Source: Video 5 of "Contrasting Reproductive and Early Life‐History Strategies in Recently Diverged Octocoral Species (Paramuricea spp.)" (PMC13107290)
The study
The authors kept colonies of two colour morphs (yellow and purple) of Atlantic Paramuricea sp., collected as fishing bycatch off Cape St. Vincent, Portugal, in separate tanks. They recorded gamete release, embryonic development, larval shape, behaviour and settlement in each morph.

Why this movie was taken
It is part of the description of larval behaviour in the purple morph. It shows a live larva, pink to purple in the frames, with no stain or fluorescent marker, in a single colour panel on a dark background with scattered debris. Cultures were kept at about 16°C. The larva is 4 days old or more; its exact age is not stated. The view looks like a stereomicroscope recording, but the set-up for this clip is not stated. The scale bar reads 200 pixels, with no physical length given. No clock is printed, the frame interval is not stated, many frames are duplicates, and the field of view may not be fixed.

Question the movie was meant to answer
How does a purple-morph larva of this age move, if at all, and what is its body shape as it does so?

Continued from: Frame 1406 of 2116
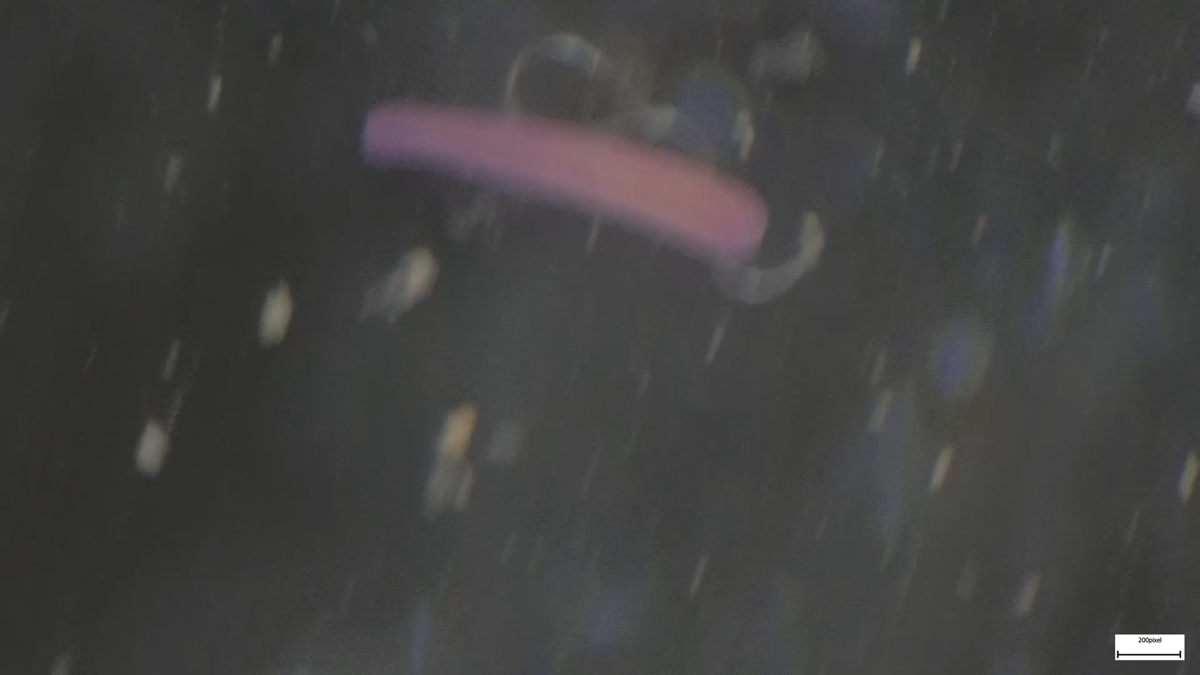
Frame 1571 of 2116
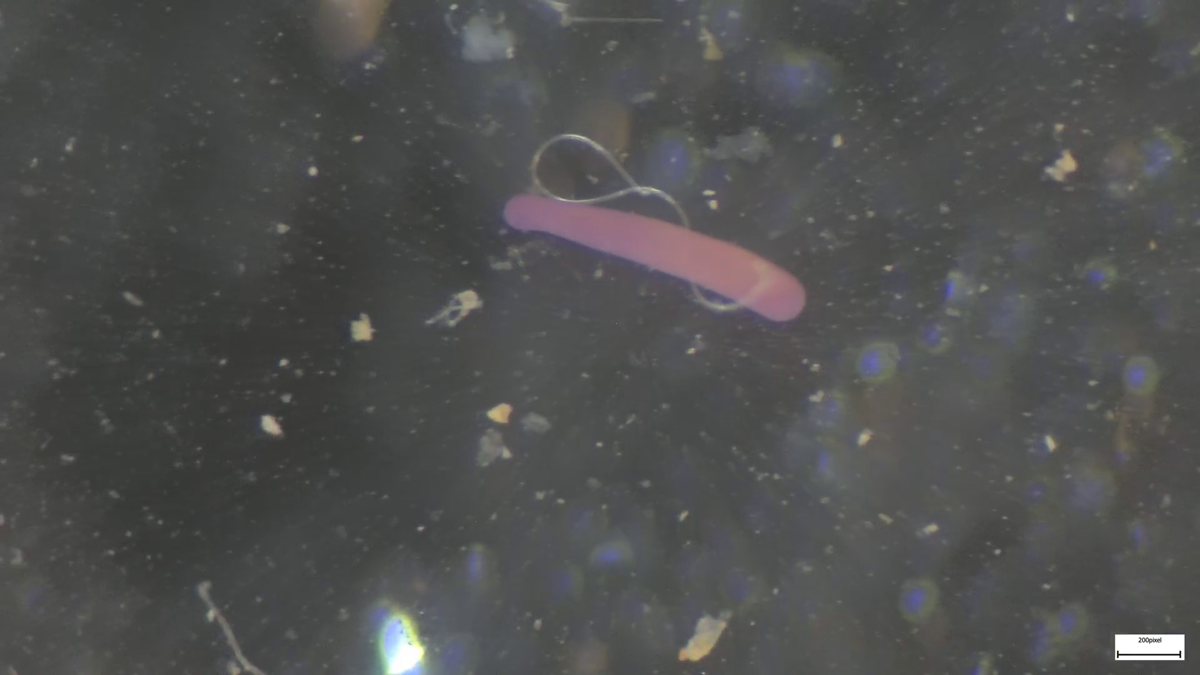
The planula keeps gliding broad end first and slips beneath the strand's free end while its trunk still hides the middle section, so it is threading between parts of the strand that lie at different depths. Early on, the free end is blurred just ahead of the sharply focused front, as expected if it stands higher; it then shows across the front as a pale line. An opaque body that hides the middle section makes it unlikely that this line is seen through the tissue.

Against the debris, the larva advances about a quarter of its body length at an even pace, without recoiling. The strand keeps its shape and place, so any brush with it is too light to move it visibly. Beating cilia, perhaps with mucus, could let the ectoderm slide past without sticking.

The shallow crescent is held almost unchanged while the heading swings only a few degrees, so contractile tone on the concave side is probably steady. The larva's smaller appearance is reduced magnification, shared by the debris; scaled length is steady, again arguing against peristalsis.

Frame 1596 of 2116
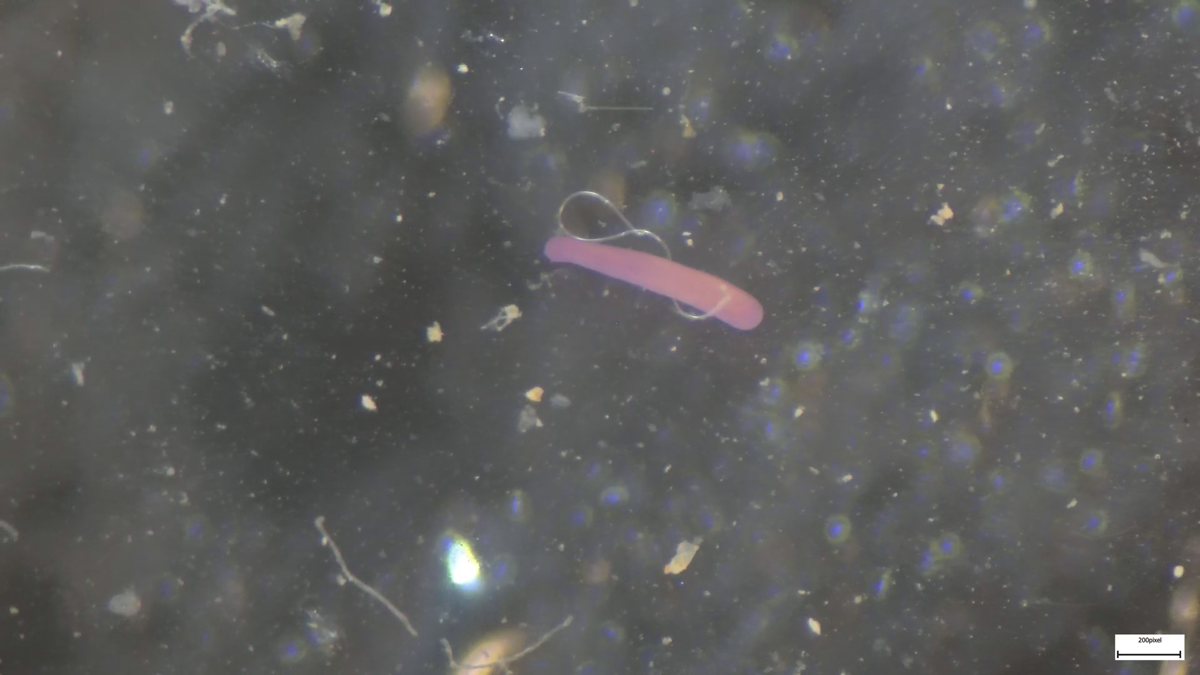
The planula probably continues its slow glide beneath the strand's free end, with no clear change in behaviour. Once the lower magnification is taken into account, slightly more of the broad front lies beyond the strand and the narrow end has moved a little closer to the loop. Both shifts are only about 3% of body length, near the measurement limit, but they agree in direction and match the earlier pace, as continuous ciliary beating would predict.

The larva has not contracted: its apparent length and the debris spacing shrink by the same quarter or so. It keeps its heading and almost straight, tapered form, so contractile tone is probably steady, with no squeezing wave. The pale free end still crosses the front, and the strand keeps its shape without visible pulling. Its persistence supports the threading interpretation, but does not show whether the ectoderm is touching the strand.

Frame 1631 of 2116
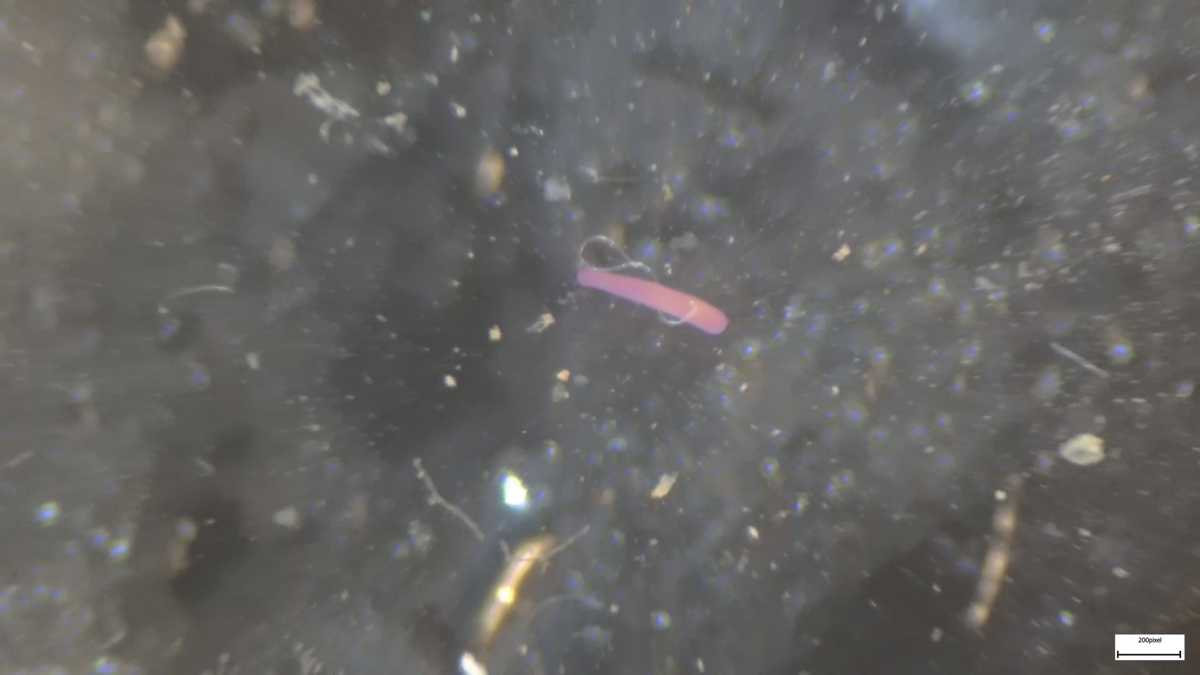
The planula is still gliding slowly beneath the strand's free end, and the evidence for this is now firmer than in the last interval. Scaled to the surrounding debris, both ends advance by about 5% of body length along the same line, and more of the broad front emerges beyond the free end. That agreement and the match to its earlier pace fit uninterrupted ciliary beating, although the small distance and zoom smear make the exact speed uncertain.

The larva has not contracted: its length and the debris spacing both shrink by just under a third, so this is another drop in magnification. Its heading hardly changes and it remains an almost straight, tapered club, probably with steady contractile tone and balanced thrust on its two sides. The strand keeps its shape and place as the body moves beneath it, which again argues against sticking or visible pulling, but light contact remains possible.

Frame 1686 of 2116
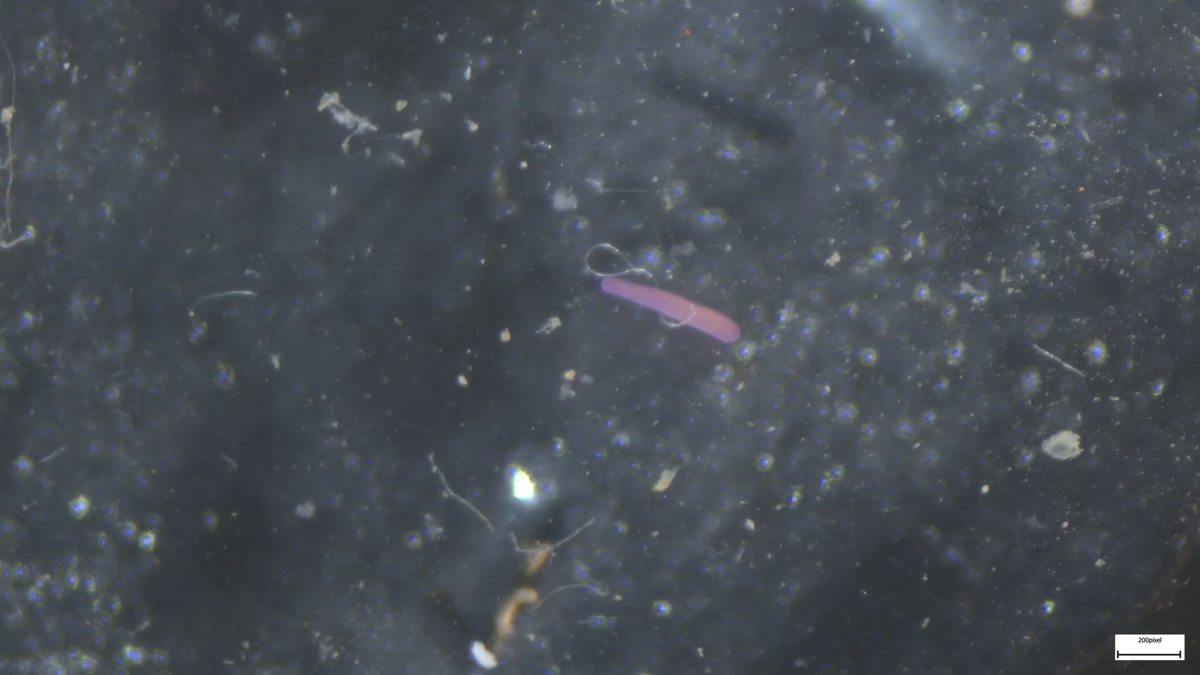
The planula continues its glide, broad end first, and its narrow end has now left the side of the strand's loop. Scaled to the debris, both ends advance by a little over a tenth of body length along nearly the same line, at close to the earlier pace. The strand's free end now crosses the trunk farther behind the leading tip. This supports sustained ciliary thrust and sliding without sticking, as the loop keeps its shape and place.

The larva holds its nearly straight, tapered form and its heading shifts by no more than a few degrees, probably through steady contractile tone and balanced thrust. It appears slightly shorter mainly because magnification falls again.

Its deeper hue is not evidence of pigment change: the background and debris shift in tone too, so the lighting changed. The larva shows no obvious turn or contraction as this happens, but so mild and brief a change is a weak test of light sensitivity.

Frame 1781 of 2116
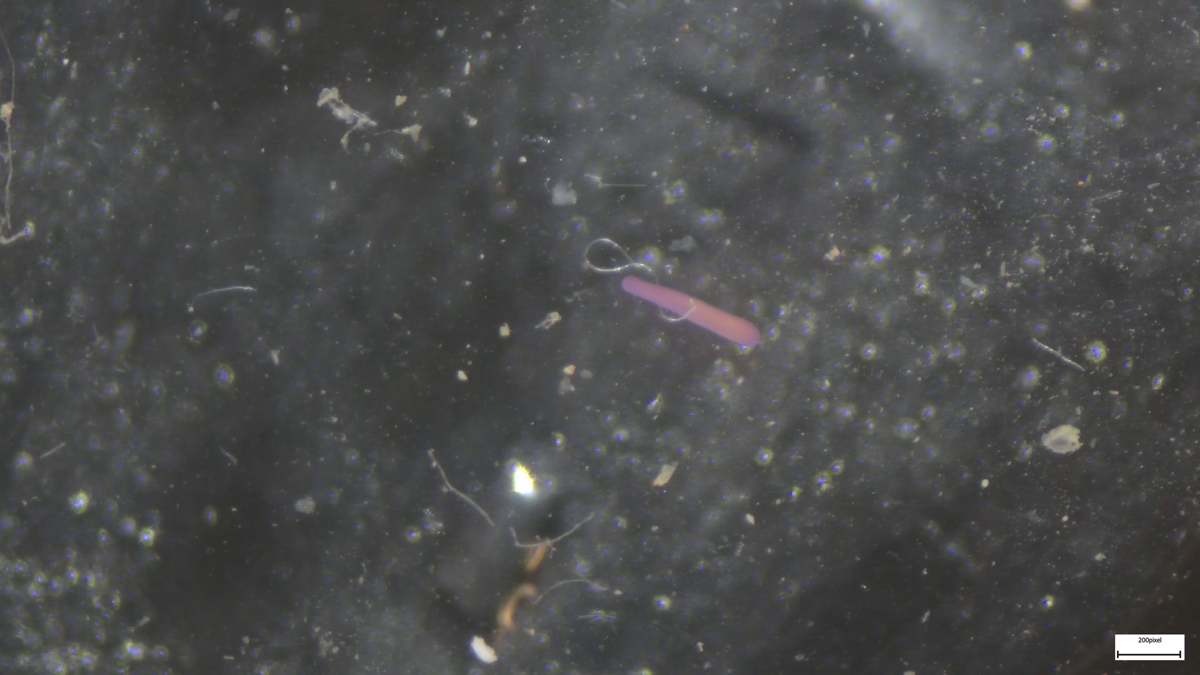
The planula keeps gliding broad end first, and its narrow end draws clear of the strand's loop. With magnification now steady, both ends advance by roughly 15% of body length against the debris, fairly evenly and at close to the earlier pace. The strand's free end has slipped back to about mid-trunk while the strand holds its place, so the ectoderm still shows no sign of sticking. Length is nearly constant, and the slight remaining bend opens as the heading turns only a few degrees. Ciliary thrust is probably steady, with contractile cells relaxing on the concave side.

A dark streak parallel to the larva, more than a body length to one side, shifts by about the same amount. It is probably the larva's shadow on a deeper surface. If the dish is transparent, that surface could lie beneath it, so the shadow does not show that the larva has left the dish floor. The larva still shares its focus with immobile debris, which remains compatible with gliding close to a surface.

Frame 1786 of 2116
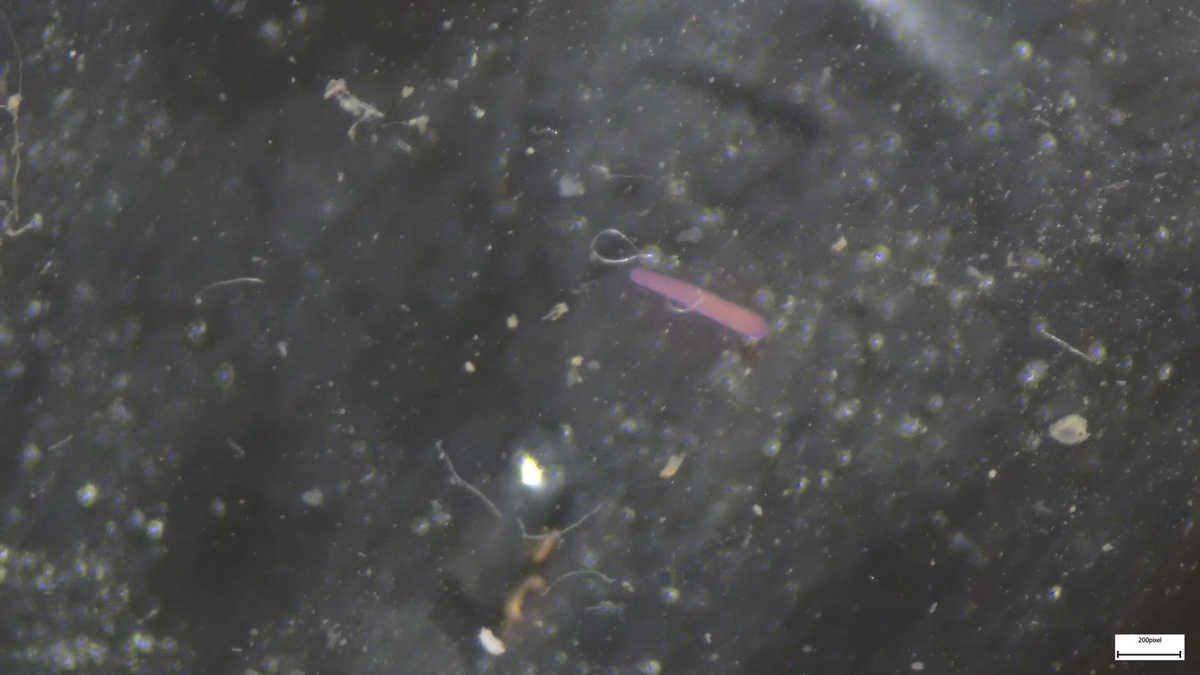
The planula shows no clear change in behaviour over these few frames. Both its ends are displaced by the same small amount and in the same direction as the strand and the well-defined debris nearby. The dish or field of view therefore moved, and the larva did not dart sideways, across its own long axis. Several blurred, round specks do not shift with the debris; they probably lie on a separate layer that does not move with the dish, so they are not a reliable reference for the larva's speed.

The larva keeps its length, heading and nearly straight, tapered form, which suggests steady contractile tone. The strand's free end stays at mid-trunk, so any glide was too small to measure here; whether the cilia kept beating cannot be judged. The larva does not bend or recoil as it is displaced, although so brief a shift is a weak test of mechanical sensitivity. The dark streak moves roughly with it, which is compatible with a shadow but adds little about the larva's height above the bottom.

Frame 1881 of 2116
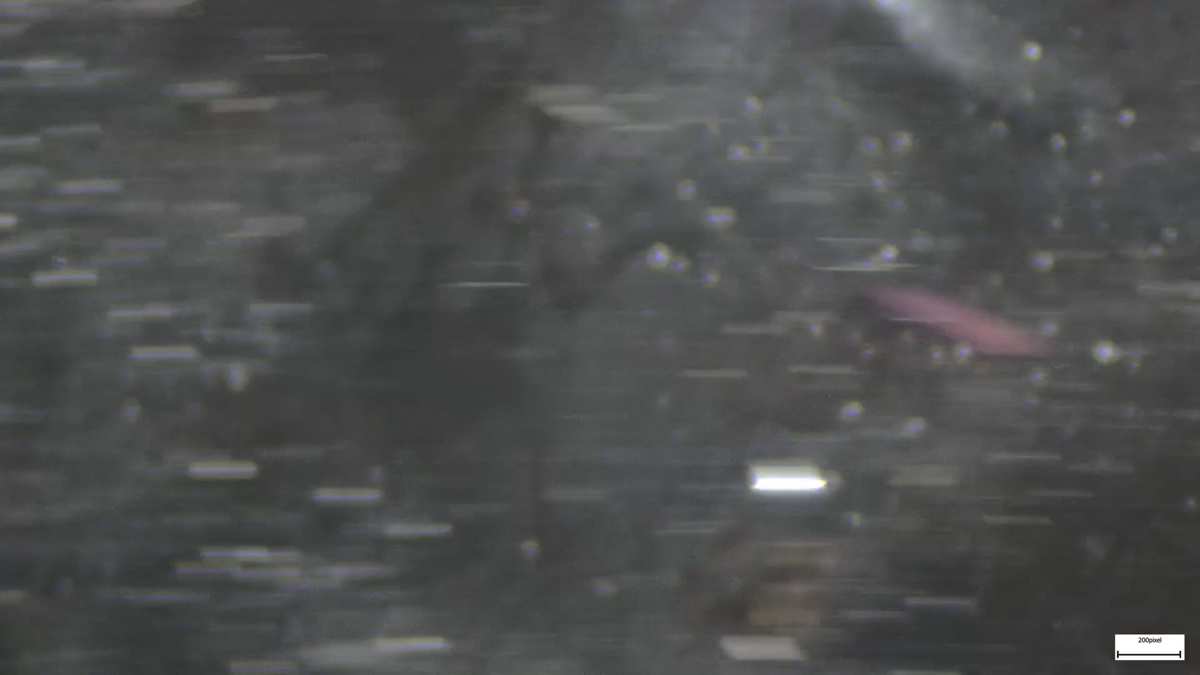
The planula keeps gliding slowly, broad end first, until the dish is moved abruptly at the end. Before that, both ends advance about 13% of body length against the well-defined debris, evenly and close to the earlier pace. The strand's free end stays in place and now crosses nearer the narrow end. Steady length and heading, with no squeezing wave, again fit continuous ciliary beating with balanced thrust and steady contractile tone, and the ectoderm still slides past without visible sticking.

The large final displacement is passive, because the bright debris moves by nearly the same amount and in the same direction. Smear along that direction stretches the larva's outline, so a contraction, bend or speed change cannot be judged.

Many round, blurred specks barely move during this displacement, which supports placing them on a separate layer outside the larva's water, such as the stage.

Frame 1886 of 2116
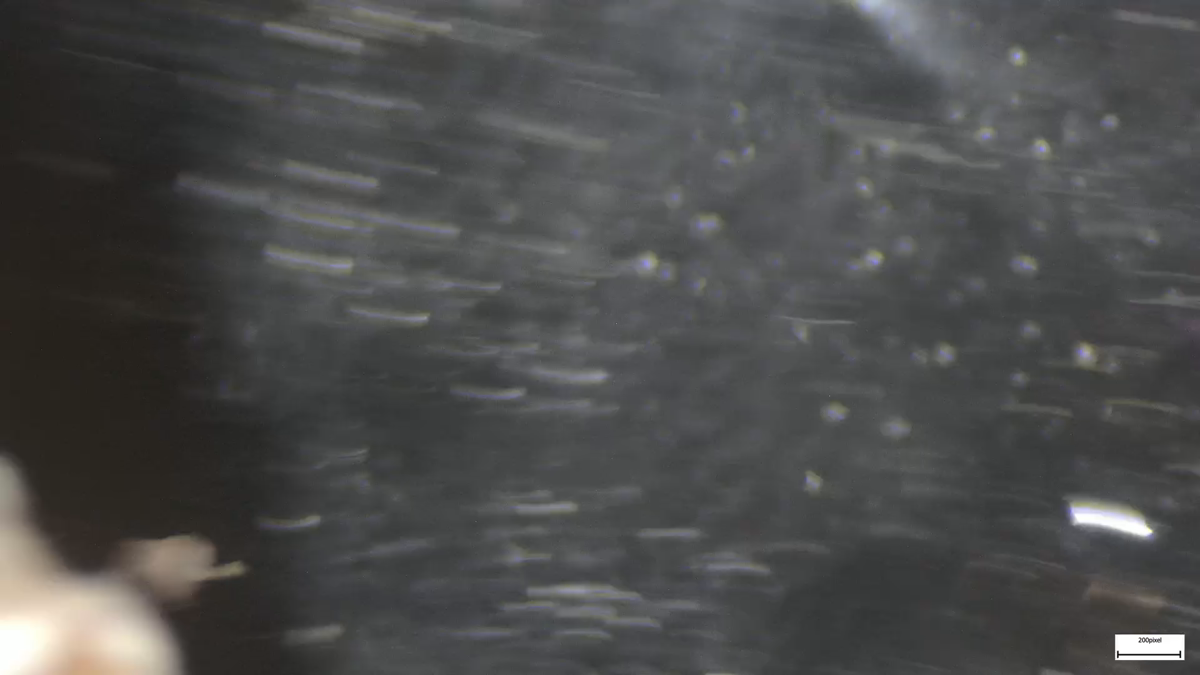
The planula leaves the field because the dish is moved, not through a burst of its own swimming. The brightest piece of debris is displaced by about twice the larva's apparent length, and the same displacement would carry the larva beyond the edge of view. That is far more than its glide, about a tenth of a body length over the previous interval, could achieve in these few frames. The curved debris smears suggest that the dish is turning as well as sliding. Ciliary beating, body shape and any response to this disturbance can no longer be judged.

The round specks again barely move, which strengthens the view that they lie outside the larva's water. A pale, lobed object, with a smaller fragment and a smeared granule beside it, comes into view beyond a dark border. These are less smeared than much of the debris, as can happen when a dish turns, because smear then differs from place to place. The object could be coral material, stone or shell; nothing identifies it as a polyp or a settlement surface.

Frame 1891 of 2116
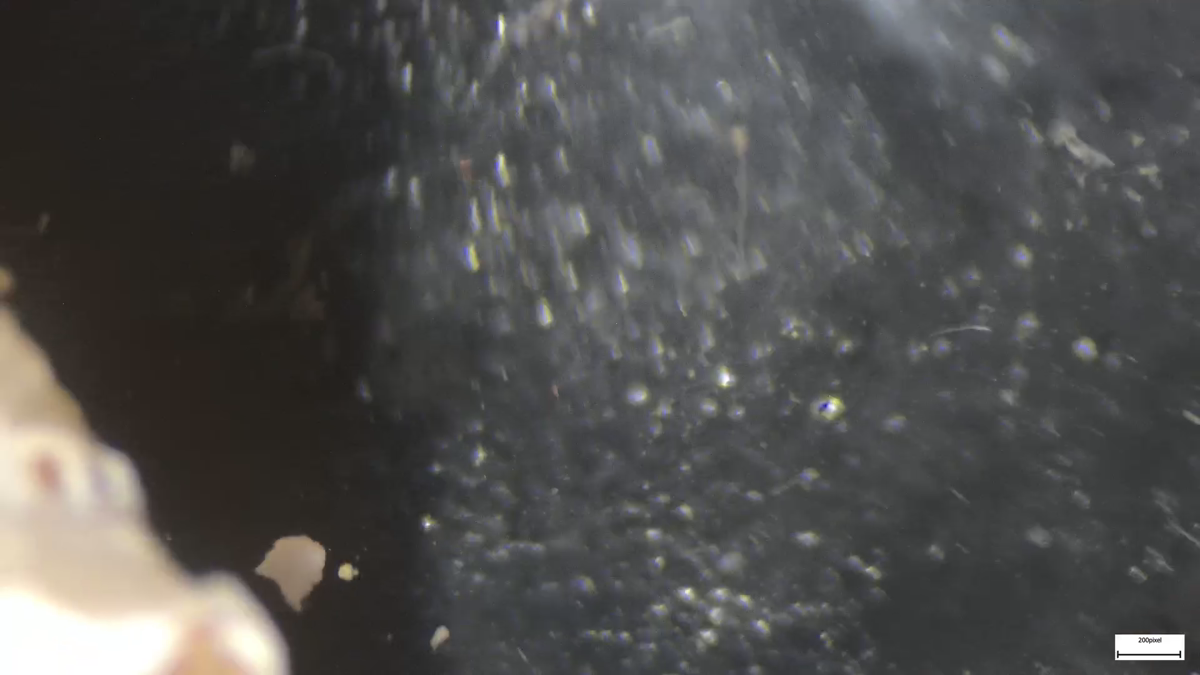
The planula is still out of view, so its ciliary beating, body shape and response to the disturbance cannot be judged. No purple, club-shaped body can be recognised; a thin, pale thread with a knob at one end is too slender and too pale to be identified as the larva. Debris smears now run nearly across their previous direction and shorten sharply toward one part of the field. That pattern fits a dish being turned as well as shifted by hand, so these displacements say nothing about swimming.

The pale object now resolves as a large, lobed mass with reddish patches, a separate jagged fragment and a small granule. The uneven smear across the field agrees with all of these moving with the dish. Coral material, stone or shell is possible, but no polyp or settled larva is recognisable on it.

